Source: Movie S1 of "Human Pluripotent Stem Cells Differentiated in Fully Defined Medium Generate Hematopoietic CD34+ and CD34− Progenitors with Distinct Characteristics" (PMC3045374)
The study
The authors expose human embryonic stem cells and induced pluripotent stem cells (iPSC) to defined, animal protein-free medium and growth factors, and test whether they form blood progenitors. The iPSC line (iPSC-w) was made in their laboratory from human foreskin fibroblasts, using lentiviral OCT-4, SOX2, NANOG and LIN28.

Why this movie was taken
It belongs to the basic characterization of the iPSC line, not to the blood experiments. It accompanies a test of cardiac differentiation through embryoid body formation, and shows material from differentiating iPSC-derived embryoid bodies. There is one panel, apparently transmitted light in a round field of view, with no fluorescent marker described and no labels. The colours report nothing specific. The imaging mode, day of differentiation, magnification, scale and frame interval are not given. The file has 180 frames, about 151 of them distinct, so some are repeats; there is no printed clock.

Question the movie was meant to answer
Does the tissue formed from these iPSC show any functional sign of cardiac differentiation, and if so, where in the field and with what pattern over time?

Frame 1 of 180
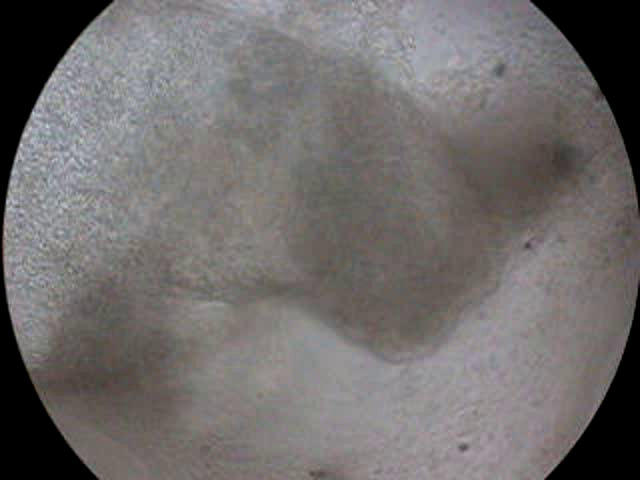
This is tissue grown from reprogrammed human fibroblasts: an embryoid body, probably attached and spreading, in which pluripotent cells have been left to differentiate into mixed lineages. Its thick core blocks the most light, so the dense central mass with a smooth, rounded margin is probably multilayered tissue, while the finely granular sheet beside it looks like thinner, packed cell outgrowth. A blurred lobe at the far end of the mass and another dense clump across the pale gap probably rise out of the focal plane. The pale areas hold only a thin layer or scattered cells and debris.

In other embryoid body cultures, some mesoderm becomes cardiomyocytes. These assemble sarcomeres, and immature ones depolarize spontaneously; each action potential lets in calcium, which triggers further release from internal stores and drives actin-myosin shortening. Gap junctions spread excitation, so a coupled patch beats together and tugs on passive neighbours. Without a marker, motion is the only readout here: cardiac muscle should produce repeated, local shortening and relaxation, whereas drift or medium flow would carry everything along without a rhythm.

At this moment the tissue is intact and continuous, but one still image cannot show whether any part contracts, and no cell type can be identified from shape alone.

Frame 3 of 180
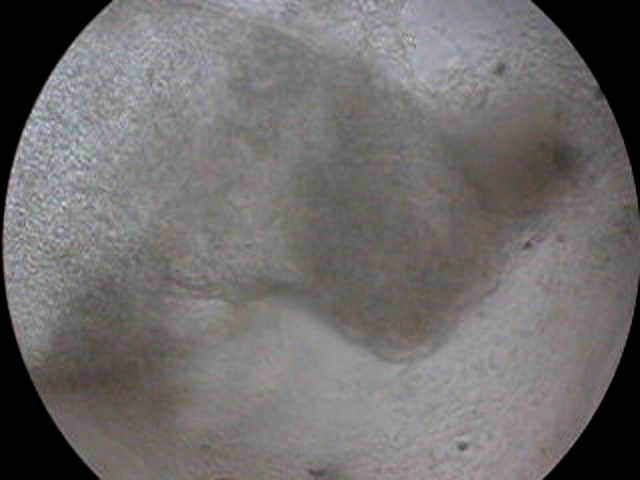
The tissue shows no resolvable contraction over this interval. The rounded tip of the dense mass, its junction with the strand-like edge beside the pale gap, and the two out-of-focus lobes keep the same positions relative to each other and to the specks on the thin layer around them. The granular outgrowth changes most, but its grain flickers without any shared direction and no boundary is pulled with it, so this is probably image compression rather than cells shortening.

A quiet stretch this brief does not argue against cardiac muscle. In other cultures, immature cardiomyocytes relax between beats while calcium is pumped back into stores and out of the cell, and the membrane drifts slowly toward its next threshold. This tissue could be in such a pause, or it could hold no beating cells. The present outline serves as a provisional resting shape for judging later movement.

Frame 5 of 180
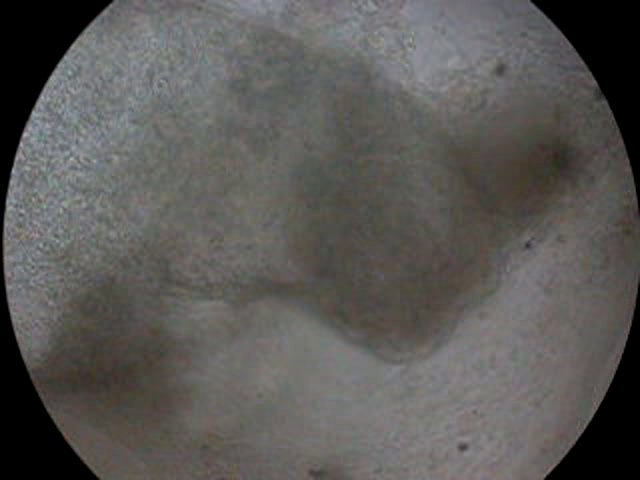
The dense tissue does not contract here. Its tip, the margin facing the open side and the strand beside the pale gap keep their positions relative to the specks on the thin layer. The whole field dims by about a fifth in one step, which makes the tip look fuller and the strand cleaner without moving either edge. An exposure change of this kind affects the thin layer, the separate clump and the mass together, so it says nothing about the state of the cells.

Real shortening in a coupled patch should displace one part of the tissue relative to its neighbours and then let it return, and neither is seen. In other embryoid bodies, beating areas also spend much of each cycle relaxed, so such a short still stretch cannot tell quiet muscle from tissue with no muscle. The outline seen here, under the new and steadier exposure, is the better reference for judging later movement.

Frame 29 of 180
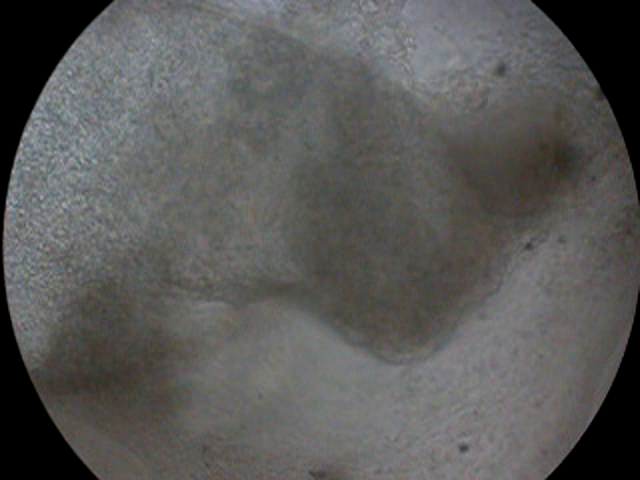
The dense tissue stays in one shape through this interval, with no shortening and no relaxation. Its blunt tip, the margin facing the open side and the strand bordering the pale gap hold their places relative to the specks. A slight shift late in the interval carries specks, clump and tissue along together, so it is drift of the view and not a pull by cells. The granular outgrowth flickers without any shared direction.

This long still stretch makes the blunt outline a plausible resting shape. Immature cardiomyocytes elsewhere often beat with long pauses, while calcium stays low and the membrane drifts slowly toward threshold, and a weak patch buried in passive tissue could be damped at the surface. Tissue without any muscle would look the same. So far the movie shows no rhythm and no beating site.

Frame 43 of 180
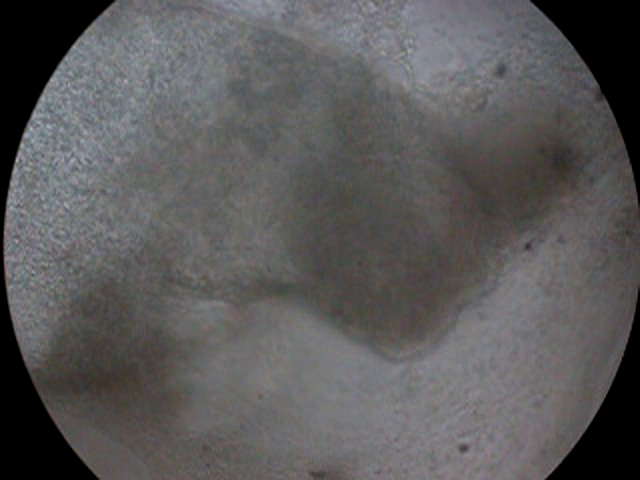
The tissue begins its first contraction. It holds its blunt form for the whole interval until the last step, when the tip draws back and narrows, the margin facing the open side pulls in with it, and the neighbouring out-of-focus lobe starts to lose its distinct rounded lower edge. The core of the mass darkens by about 4% at the same moment, and the thinner tissue beside it by about 2%, while the specks on the thin layer and the separate clump stay unchanged. A local pull with local darkening rules out drift or an exposure change.

Darkening in transmitted light probably means that the tissue is thickening as it shortens in the plane, as muscle does at constant volume. The long quiet phase followed by an abrupt change suits a coupled patch firing after a pause. In cardiac cultures, a few pacemaker-like cells reach threshold and gap junctions recruit the rest, but nothing here reports voltage or calcium. Relaxation has not yet been seen, so rhythm and cardiac identity remain unproven.

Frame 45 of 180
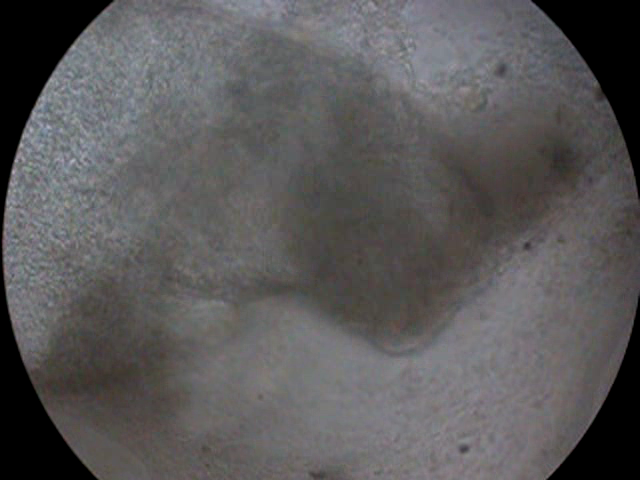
The tissue shortens further, so this is the main pull of the contraction that began at frame 43. One frame repeats, and then in the last step the tip draws back to well over twice its earlier displacement, the margin on the open side moves in as far and straightens, and a dark crease sharpens where the mass meets the out-of-focus lobe. The specks far from the mass stay put.

The contraction reaches well beyond the tip. The core is now more than 8% darker than at rest and the tissue between it and the granular sheet about 5 to 6% darker. The grain of the sheet itself also rearranges, while the separate clump and the thin layer do not change. The tip moves most because it is the free end, which need not make it the source of force. Thickening across the core suggests that many cells there shorten together, probably as a coupled patch, and drag the sheet they are attached to. Recoil and a repeat are still needed to show beating.

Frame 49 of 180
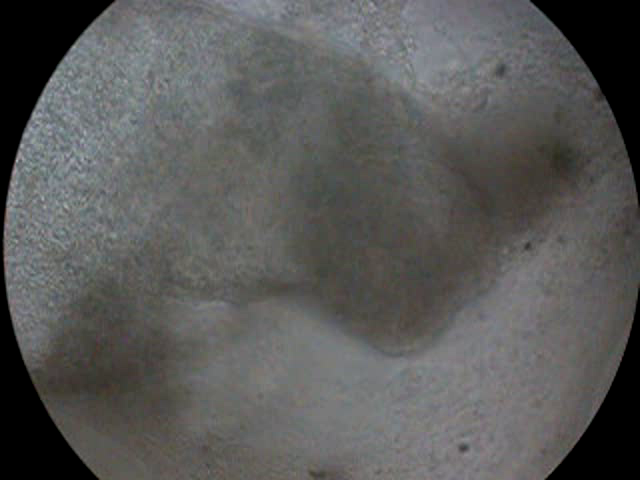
The tissue reaches full contraction and has just begun to relax. The tip draws in slightly more by about frame 47, then gives back roughly a quarter of its displacement in the last step. The margin on the open side has also started outward, but the crease next to the out-of-focus lobe is still visible and the lobe has not regained its full outline. The core has lost nearly half of its darkening, and the strand by the pale gap has already recovered most of its small shift.

A pull that peaks within about four frames and then reverses favours a twitch over growth or migration. In cardiomyocytes, calcium is cleared from the cytosol, cross-bridges let go and stretched neighbours recoil, which is probably what happens here. The strand is ahead of the tip, so force may not fall everywhere at once, although a lightly loaded strand could simply spring back sooner. Recovery is far from complete, and a second cycle is needed before this can be called beating.

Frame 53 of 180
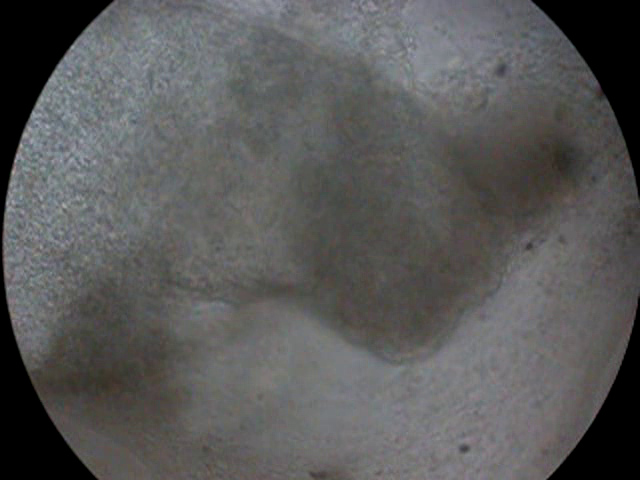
The tissue carries out most of its relaxation here. The tip of the mass pushes back into the pale gap in one large step by about frame 51 and a smaller one by frame 53, with repeated frames between, and by then has recovered almost nine-tenths of its displacement. The margin on the open side swells outward with it, the crease fades, and the lobe regains its rounded lower edge. The core and the neighbouring sheet brighten back toward their resting level while specks far from the mass stay put.

The recoil is fast at first and already slowing. This suits active cells letting go while stretched passive tissue springs back against a viscous surrounding. In immature human cardiomyocytes elsewhere, the calcium pump of the internal store is weakly expressed (PMC4055054), which can prolong relaxation; the movie cannot separate that from tissue viscosity. Brightness and outline recover together, which supports reading the darkening as thickening during shortening. No new shortening has begun, and rhythm is still untested.

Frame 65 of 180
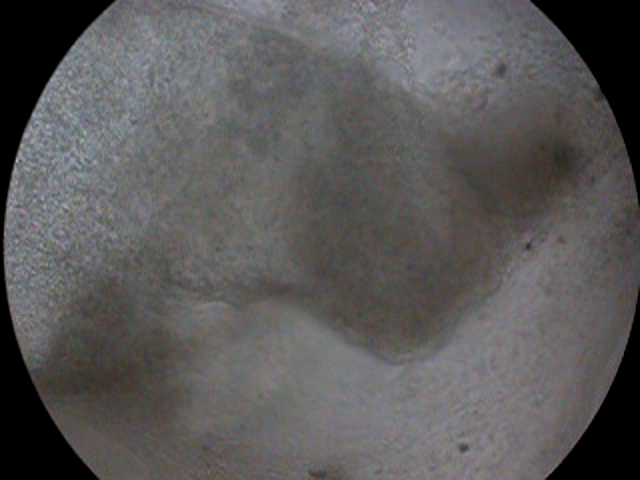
The tissue completes the slow tail of its relaxation and then rests. The tip gains only the last tenth of its displacement, mostly by about frame 60, and then keeps its blunt, extended form, with the margin on the open side and the strand almost still beside the fixed specks. The lobe keeps the rounded lower edge it had already regained. The granular outgrowth flickers without a shared pull, and the core stays at its resting brightness.

Returning to this form and staying there supports the blunt outline as the resting shape, and argues against slow retraction or creep. The long tail after a fast recoil suits passive tissue settling after force has gone. If cardiac muscle is responsible, its cells are probably at low cytosolic calcium, drifting toward the next threshold, though nothing here shows that directly. With only one contraction seen, no interval can be estimated yet.

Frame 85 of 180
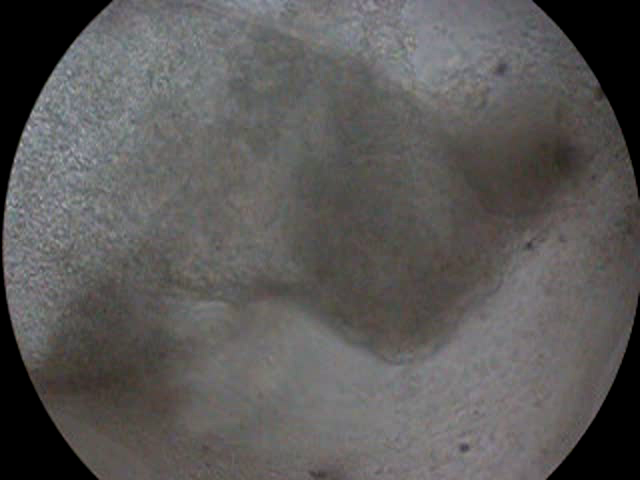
The tissue rests throughout this interval. The tip stays blunt and extended, the margin on the open side, the strand and the out-of-focus lobe hold their places, and the core keeps its resting brightness while the granular outgrowth only flickers. Slight softening of the margin and the nearby speck at the end comes with a change in image detail and involves no movement.

The rest now lasts several times longer than the contraction did, which fits discrete twitches better than continuous creep. If cardiomyocytes drove the earlier movement, their calcium is probably low and a few pacemaker-like cells are drifting toward threshold, after which gap junctions would recruit their neighbours. Other spontaneously active muscle could also pause in this way. A second contraction in the same place, with the same retraction and darkening, would show that the first was not a single twitch.

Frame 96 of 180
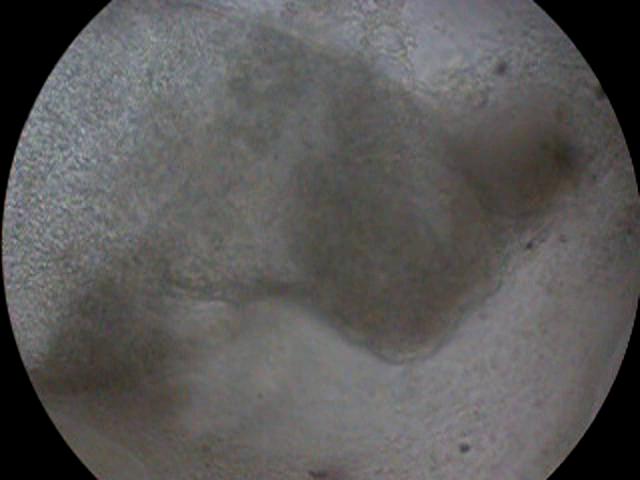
The tissue rests for nearly all of this interval, and a second contraction starts inside it at the very end. The tip stays blunt and extended and the open-side margin and lobe look unchanged. In the last image, shown at frames 95 and 96, the core darkens by nearly 2%, most clearly on the side toward the crease, and shifts very slightly inward, while the tip has barely moved and the granular sheet not measurably.

This small change is many times larger than the core's fluctuations at rest, and it has the same sign as the darkening during the first contraction, so it is probably the earliest phase of a new one. It also gives the first hint of where force begins: in the core near the crease, before the free end has visibly answered. In cardiac tissue this could be the region that excites first, or simply the most strongly contracting part, seen early. The pause since the first onset is a little over 50 frames.

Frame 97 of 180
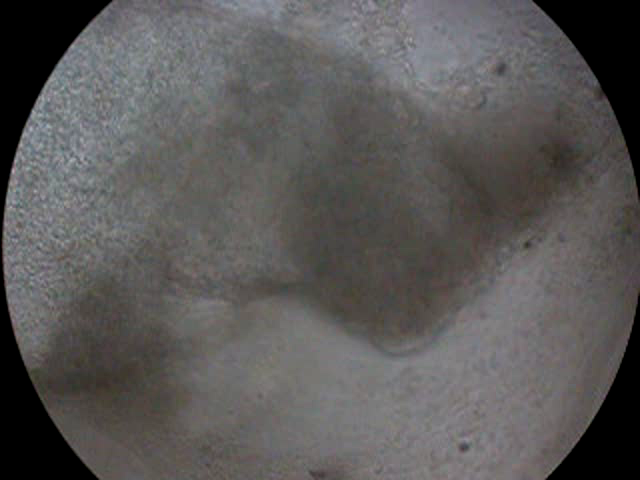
The tissue contracts strongly for a second time. Within a single frame step the tip of the mass draws back toward the core and narrows, the margin on the open side straightens, a dark crease sharpens between the mass and the out-of-focus lobe, and the lobe loses its rounded lower edge. Specks far from the mass stay put. The core darkens by more than 7%, the tissue between it and the sheet by 5 to 6%, and the grain of the sheet rearranges again, so the response covers most of the tissue and is only largest at the free end.

The core led by one image, having begun to darken at frame 95. The same parts move in the same directions as at frames 43 to 45, which suggests that one coupled region fires repeatedly, with its force starting near the core. Such rapid spread fits gap-junction-coupled excitation, though a mechanical pull also travels quickly. The onsets lie roughly 53 frames apart. Repetition favours spontaneously beating cardiac muscle, but one interval cannot establish regularity, and relaxation has yet to follow.

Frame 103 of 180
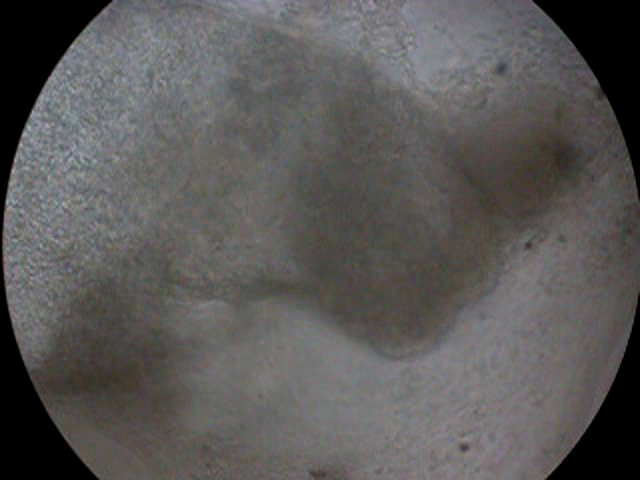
The tissue completes its second contraction, holds it briefly and begins to relax. The tip draws in by about a further quarter of its excursion by frame 99, stays nearly there through frame 102, then springs back more than halfway in the last step. In that step the margin on the open side bulges outward, the out-of-focus lobe shows its rounded lower edge again and the core loses more than half of its darkening, while nearby specks stay fixed.

A fast pull, a short hold and an early, rapid recoil suit coupled cardiomyocytes: force probably persists while cytosolic calcium is high, then falls as calcium is pumped away and stretched tissue springs back. The strand by the pale gap is again ahead, with only about a fifth of its small shift left while the tip keeps nearly half. Because this order repeats from the first beat, relaxation may not be simultaneous across the tissue. In sheets of iPSC-derived cardiomyocytes, relaxation also starts in one area and spreads (PMC7511828), but unequal load could give the same order here.

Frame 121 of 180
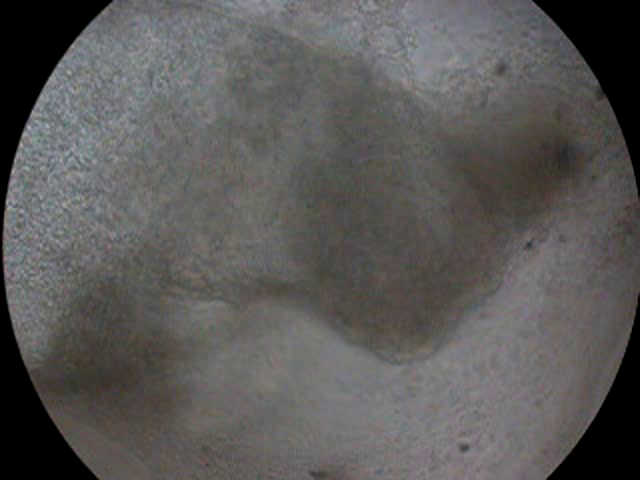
The tissue finishes its second relaxation and returns to rest, so the movie now shows two full cycles of shortening and recovery. The tip of the mass keeps pushing into the pale gap and blunting until about frame 109 to 112, with most of the gain by frame 105. The margin on the open side refills, and the crease beside the out-of-focus lobe fades more gradually. The core and the sheet regain their resting brightness and grain. After that the outline holds, and the specks on the thin layer stay fixed throughout.

Recovery that slows toward the end suits falling active force plus recoil of viscous, passive tissue. Returning to the same blunt form suggests elastic deformation by a resident contractile patch. If these are cardiomyocytes, their calcium is probably low again while pacemaker-like cells drift toward threshold.

The two onsets were roughly 53 frames apart, so another shortening might come around frame 150 if the rhythm is steady. Without a time scale or marker, other spontaneously contracting cells, such as smooth muscle with its own pacemaker cells (PMC12373395), cannot be excluded.

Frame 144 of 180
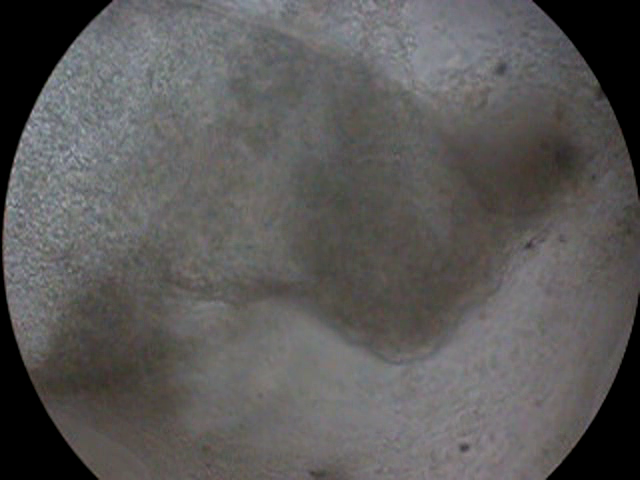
The tissue rests through this interval, and no third shortening has begun. The tip of the mass stays blunt and extended, the strand keeps its place beside the pale gap, and the margin on the open side shows only faint waviness that does not build into a pull. The core keeps its resting brightness. The out-of-focus lobe's lower edge varies slightly in clarity, which compression can explain because nothing moves with it.

The tissue is now about 48 frames past its second onset, still a little short of the roughly 53-frame gap between the first two, so this silence does not count against a rhythm. A long, flat rest after full recovery fits discrete twitches better than sustained contracture. If cardiomyocytes are responsible, their pacemaker-like cells are probably still drifting toward threshold, which the movie cannot show.

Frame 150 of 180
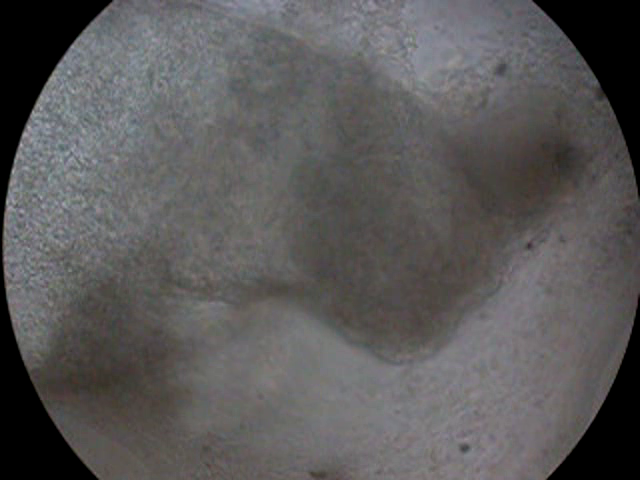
The tissue is still resting, with no third shortening by frame 150. The tip of the mass stays blunt and fully extended, the strand beside the pale gap holds its place, and no crease sharpens toward the out-of-focus lobe, whose rounded lower edge remains faintly visible. The core also shows no early darkening of the kind that preceded the second pull. The margin on the open side and the nearby speck soften and sharpen slightly, but this is no larger than compression flicker and carries no inward movement.

The tissue is now about 54 frames past its second onset, close to the only interval measured so far. If cardiomyocytes drive this, their pacemaker-like cells have probably not yet reached threshold. A pull within the next few frames would support a roughly steady rhythm; a much longer rest would point to irregular firing.

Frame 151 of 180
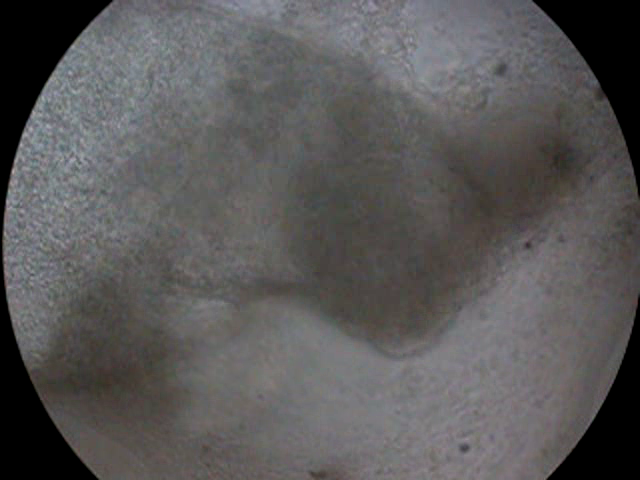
The tissue contracts a third time, and the onset is abrupt. Within one frame step the tip of the mass draws back toward the core by more than half of its earlier excursions, the margin on the open side loses its outward bulge, a dark crease sharpens against the out-of-focus lobe, and the lobe's rounded lower edge fades. Specks far from the mass hold still. The core darkens by about 7%, the thinner tissue beside it by 4 to 5%, and the grain of the sheet shifts again, so this is a broad response and not a tug on the tip alone.

In each of the three onsets the core has covered a slightly larger share of its movement than the tip, so force probably arises in the core and reaches the free end a fraction of a frame later. The three onsets are about 53 and 54 frames apart. Such even pauses, with the same parts moving each time, suit one dominant pacemaker-like group recruiting a coupled patch, probably through gap junctions. This is good functional evidence for spontaneously beating cardiac muscle, though movement alone cannot prove its identity or locate the pacemaker.

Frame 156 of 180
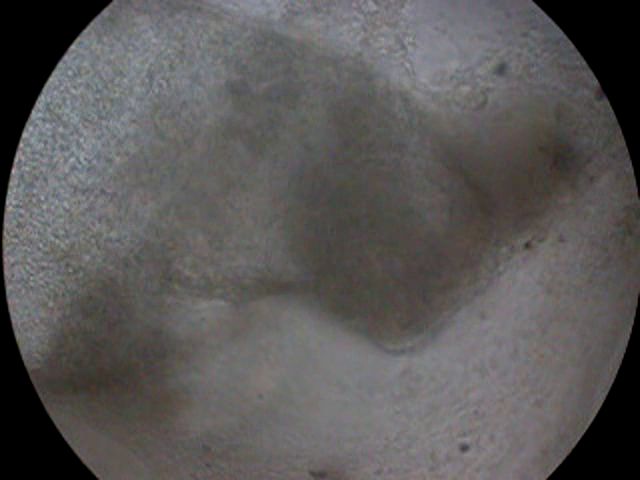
The tissue completes its third shortening and then holds the contracted shape, with no clear relaxation of the tip yet. After one repeated frame the tip draws in by about another two-fifths of its excursion by frame 153, and the margin on the open side straightens, so the end becomes a sharper wedge. That shape persists through frame 156, with the crease beside the out-of-focus lobe still dark and specks far from the mass in place. The sheet side already begins to brighten back while the tip is still drawn in.

The tip travels almost the same distance as in the first two beats, within a few per cent, with no sign of fatigue or block. Full shortening takes about three to five frames, and the images differ from beat to beat mainly in how far the pull had gone when first caught. If these are cardiomyocytes, cytosolic calcium is probably still high enough to keep cross-bridges cycling against the stretched tissue. Earlier recoils of the tip were clear about six frames after onset, so this one should show around frame 157.

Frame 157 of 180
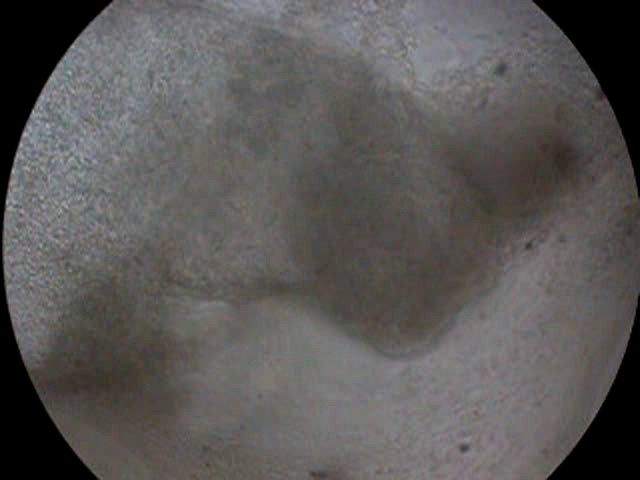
The tissue begins the main part of its third relaxation, on schedule. Within one frame step the tip of the mass pushes back toward the pale gap by almost half and broadens from a wedge to a blunter end. The margin on the open side swells outward again, the crease softens, and the out-of-focus lobe regains some of its rounded lower edge. The core loses about half of its darkening. Specks far from the mass stay in place, so this is recoil of the tissue, not drift.

Recoil comes about six frames after onset, as in the first two beats, so the length of the shortened phase repeats as well as the interval between beats. If these are cardiomyocytes, that probably reflects a similar calcium transient each time. The parts are not in step: the strand and the sheet side have given back about three-quarters of their change, the margin nearly two-thirds, and the tip less than half. The same order followed the earlier beats, so either relaxation spreads toward the free end or the tip is slower to recoil under its load.

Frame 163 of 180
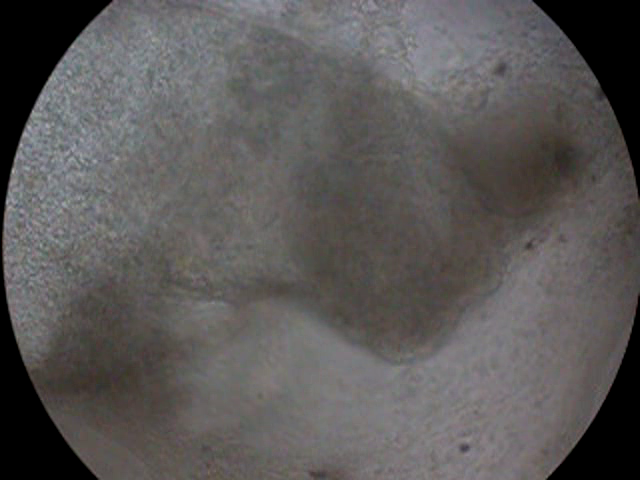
The tissue continues its third relaxation, and recovery is already slowing. After a near-still frame, perhaps a repeat, the tip of the mass pushes further into the pale gap by frame 159, then gains only a little through frame 163. The crease beside the out-of-focus lobe fades and the lobe's rounded lower edge becomes distinct again, while the specks and the far end of the strand stay fixed.

A decelerating recoil was also seen after the second beat, and suits active force that has largely fallen, leaving viscous passive tissue to creep back. If these are cardiomyocytes, most cross-bridges have probably let go as calcium is cleared.

The margin on the open side changes from fairly straight to bulging and faintly scalloped. The contraction probably pulls this surface layer taut, and release lets it buckle slightly, so it looks more like a passive covering than the source of force. Full rest is not yet established.

